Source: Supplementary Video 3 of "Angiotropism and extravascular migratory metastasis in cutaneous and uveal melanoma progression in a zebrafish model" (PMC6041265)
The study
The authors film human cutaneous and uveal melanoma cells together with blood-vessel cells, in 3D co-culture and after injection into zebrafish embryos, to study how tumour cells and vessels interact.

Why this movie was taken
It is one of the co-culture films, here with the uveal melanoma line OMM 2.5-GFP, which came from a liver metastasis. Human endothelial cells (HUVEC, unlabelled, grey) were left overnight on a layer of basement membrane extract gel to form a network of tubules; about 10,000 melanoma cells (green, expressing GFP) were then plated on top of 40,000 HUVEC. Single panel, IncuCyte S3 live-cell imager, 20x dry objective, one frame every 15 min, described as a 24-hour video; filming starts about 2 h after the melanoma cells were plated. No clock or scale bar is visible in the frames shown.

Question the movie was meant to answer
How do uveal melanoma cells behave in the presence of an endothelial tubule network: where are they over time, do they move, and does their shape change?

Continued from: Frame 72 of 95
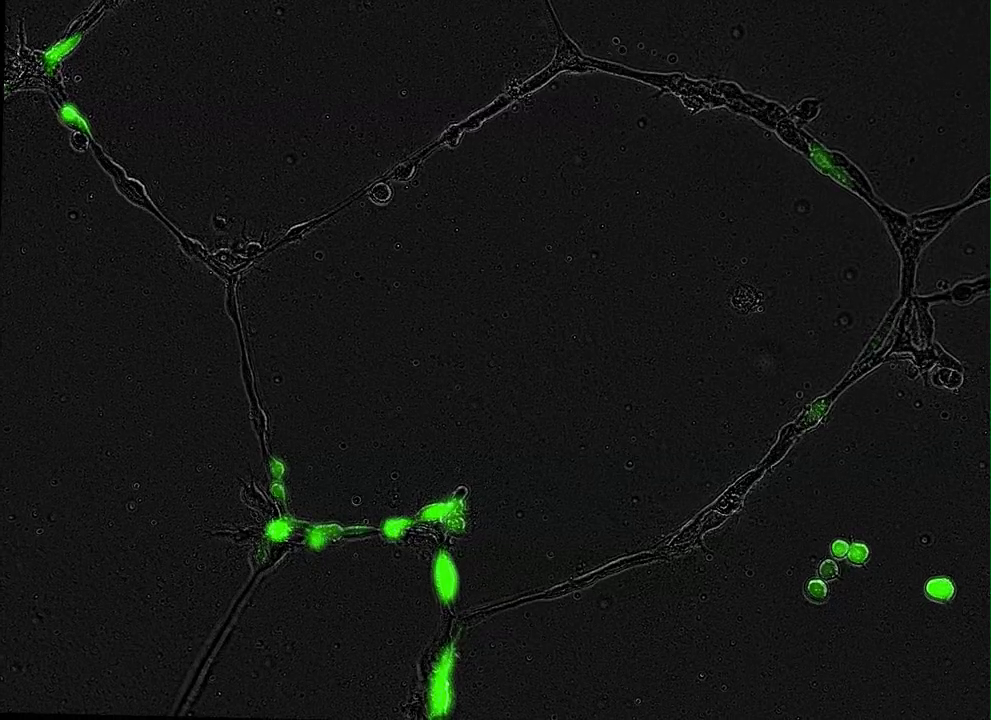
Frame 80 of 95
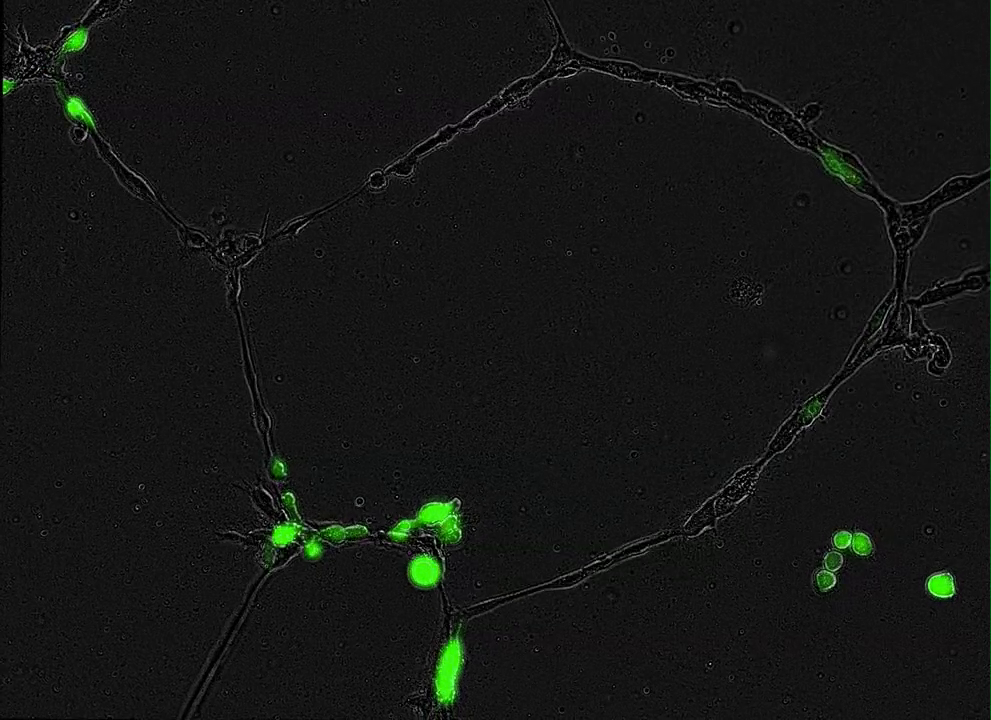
The bright melanoma cell on the descending cord lets go of its spindle shape. It stays elongated for about 45 min, becomes a sphere over the next 30 min, and remains round for at least 45 min while bulging off one side of the cord. Mitotic rounding is likely, since entering division disassembles adhesions (PMC9106588) and stiffens the cortex, but no daughters are visible; failed adhesion is the alternative. With the cord running intact beside it, this cell was probably lying on the endothelium or loosely held by it, not sealed in a lumen.

Above the lower node, the two stacked bodies separate: the lower one stretches toward the node while the upper stays behind. Independent behaviour supports my division reading. The recoiled cell spreads again, so it survived losing its grip, and the mid-cord cell lengthens.

The far-cord cell slides about half a cell diameter toward the far junction, staying fully extended, so elongated cells can move without first rounding. The five bare-gel cells remain unspread, though the solitary one becomes slightly pointed. HUVEC keep the main network connected.

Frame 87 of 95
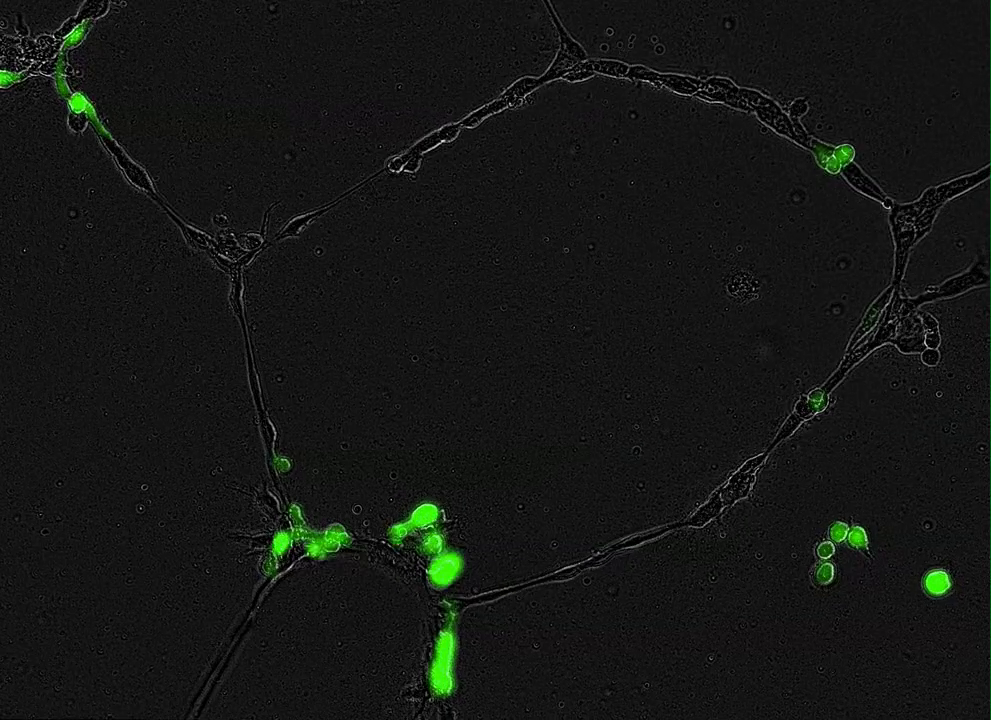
Mitosis now explains the rounding on the descending cord: about 30 min into this 1 h 45 min interval, the GFP-positive sphere becomes two equal lobes that persist for over an hour, then overlap as the pair turns. The division supports mitotic rounding over failed adhesion and shows that elongated, cord-bound cells can re-enter round shape to proliferate. The far-cord cell rounds later and becomes a lobed cluster within one frame step; division is likely, but more than two lobes keeps blebbing or death possible. The cell on the cord below the far junction also rounds up within 30 min and stays round without dividing.

The mid-cord cell abruptly draws back toward the lower node within 15 min, joins the small body there and spreads again, probably after its leading adhesions failed. Across the mesh, a melanoma cell instead extends GFP-positive processes both ways along its cord, one of them past the node to its neighbour, so neighbours are at different adhesion stages.

HUVEC bow the cord between the lower nodes into a smooth arc, probably through tension and cord fusion, leaving the melanoma clump outside it. The five bare-gel cells still do not elongate; the solitary one loses its point.

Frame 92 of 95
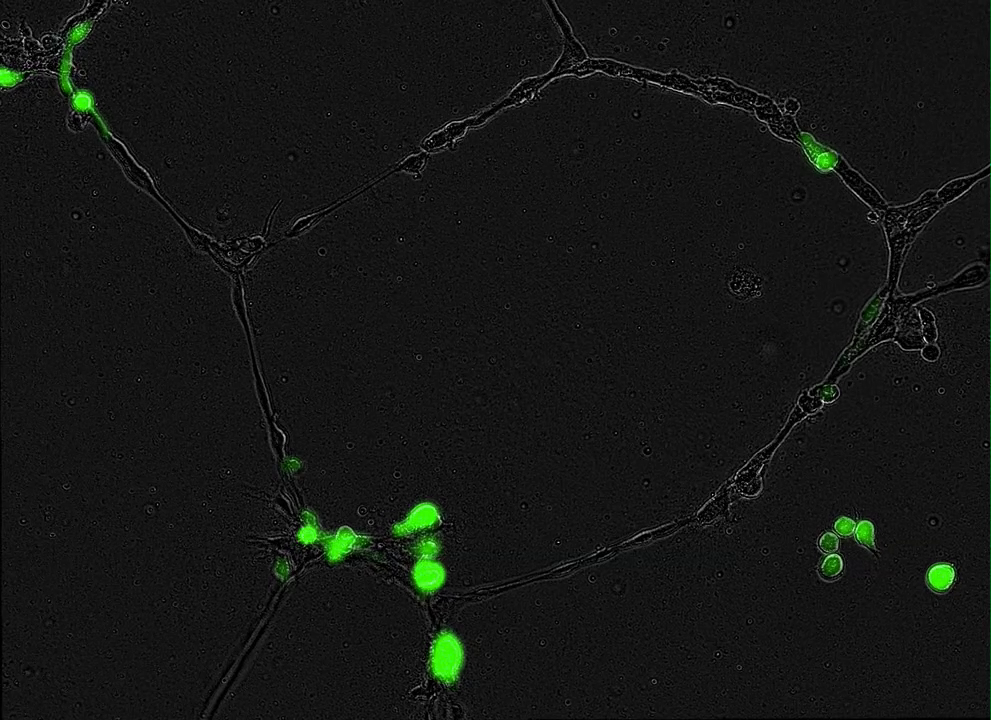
Melanoma cells keep switching between spread and rounded states on the endothelium. On the descending cord, the lowest cell stays elongated for about 30 min, then over the next 30 min withdraws its upward process and shortens into an oval. Mitotic rounding or lost front adhesion could explain this; no division follows yet. The recently divided pair just above now overlaps into one round profile, so neither daughter has visibly respread.

The far-cord cluster loses its lobes within 15 min and becomes a tapered body with a bright, round end along the cord. This rapid recovery argues against death there and leaves transient blebbing or division with one daughter spreading first. The round cell below the far junction fares differently: its profile halves and it looks granular, so it may be dying, while the dim cell at the junction stretches down the cord toward it.

At the lower node, a bright melanoma cell rounds and moves toward the cluster, separating from a dimmer cell that rounds beside the cord. Across the mesh, the process past the node persists, but the other withdraws for about 30 min and then regrows. The five bare-gel cells remain unspread. HUVEC still maintain the main network, though the upper cord thins to a lengthening bare strand as its cells retract.

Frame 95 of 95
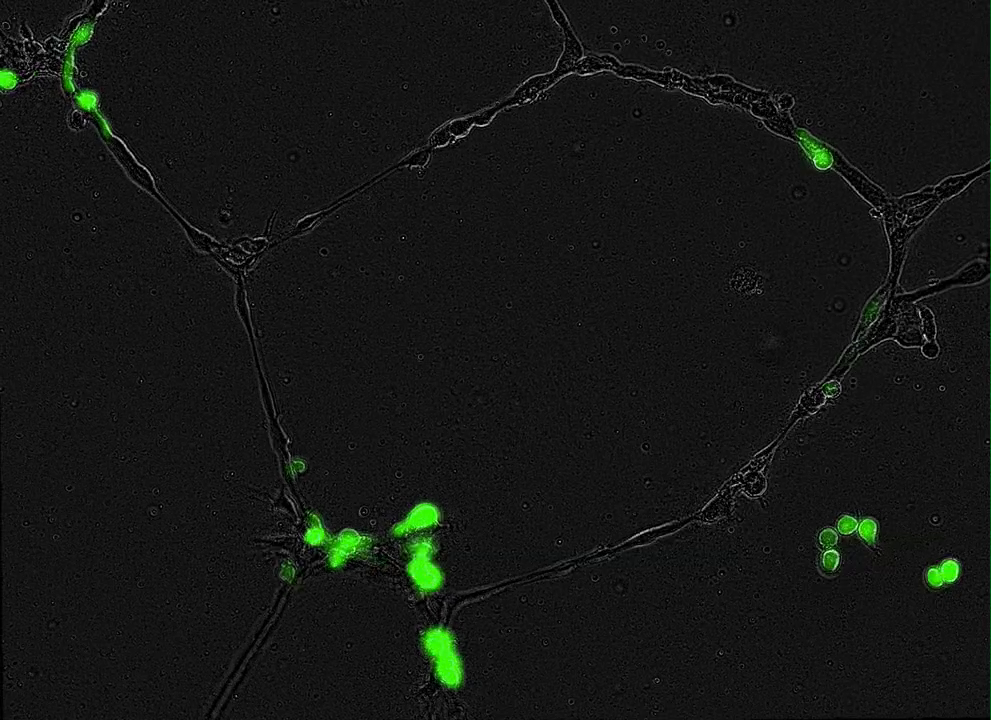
Melanoma cells are still dividing as the film ends, both on the endothelium and away from it. The lowest cell on the descending cord, oval after withdrawing its process, develops a waist within 15 min and then two lobes stacked along the cord that persist to the end. This favours mitotic rounding over lost adhesion, though saturated GFP hides the cleavage furrow. The spindle probably followed the axis the cell had while stretched along the cord.

On bare gel, the solitary bright cell stays round for 15 min, deforms slightly, then becomes two touching round bodies, very likely daughters. All six cells there remain unspread, so proliferation needs no endothelial contact, whereas sustained elongation and crawling were seen only on cords. The pair above shows two lobes again, but neither daughter has clearly respread.

The far-cord cell keeps its tapered shape, further against death, and the two-way processes across the mesh persist. HUVEC still hold the main network together; whether any melanoma cell lies inside a cord remains unresolved.

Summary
HUVEC form tension-bearing cords on basement membrane gel, and these cords act as both adhesive tracks and moving scaffolds for the melanoma cells. At 0 h (about 2 h after plating), nearly all melanoma cells are round, roughly half of them at cords. Divisions begin by 2 h 15 min. Between 2 and 6 h, contacting cells flatten and stretch along the cords after variable delays, while HUVEC retract a blind branch and carry its melanoma cells toward the node; two isolated groups meanwhile move toward endothelium. By 8.5 h both have reached it, probably through gel traction plus crawling. From 10 to 16.5 h, cells leave their clusters by protrusion and body transfer, in different directions, while cords also shorten. From 17 to 23.5 h, they switch between spindle and round shapes through recoil, lost adhesion or mitosis. The few cells left on bare gel divide but never durably elongate. The main HUVEC network lasts to the end, though remodelled, with one cord thinned to a strand.

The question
The movie answers this partly. Location is clear at low resolution: melanoma cells begin both on cords and on gel (frame 1), and by frame 50 all but five visible cells lie at the endothelium. They move along cords, most convincingly in frames 42–60, when one cell travels over two cell diameters from the far junction in about 2 h and others leave their clumps, although HUVEC contraction also transports them (frames 16–25 and 60–67). Their shape changes reversibly: round cells become spindles or extend processes (frames 16–60), then recoil or round up (frames 70–95). Bare-gel cells stay mostly round. Whether contact causes spreading is suggested, not proven, since few cells were left alone. Whether any cell enters a lumen is unresolved, because this view lacks depth; in a mouse brain model, melanoma cells spread along the outer vessel surface (PMC4822155).

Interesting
1. Proliferation and spreading appear uncoupled. Bare-gel cells divide (frames 10, 42, 50, 95) yet stay round there, so endothelial contact may supply adhesion or stiffness rather than a growth signal. One cell came to a point just before touching a junction (frames 31–34), so a cue carried by the gel or medium is possible. Moderately sure; few cells. Test: plate melanoma cells on fixed or decellularised cords, in HUVEC-conditioned medium, and on stiffer gel.

2. Cord-bound cells recoil within one 15 min step (frames 70–71 and 81–82), the first by about one cell diameter. They probably store actomyosin tension between a front and an anchored rear, and the front slips. The recoil is clear, the mechanism a guess. Test: image every few seconds with actin and adhesion reporters, with or without myosin or integrin inhibition.

3. The two cords holding most melanoma cells shorten late: the one between the lower nodes by about a fifth (frames 50–81) before bowing, the descending one by more, while the opposite side changes less. Melanoma cells might add tension or weaken HUVEC junctions, but ordinary network contraction could explain it. Low confidence; one network. Test: compare cord lengths with melanoma load across many fields and with HUVEC alone, adding VE-cadherin imaging.

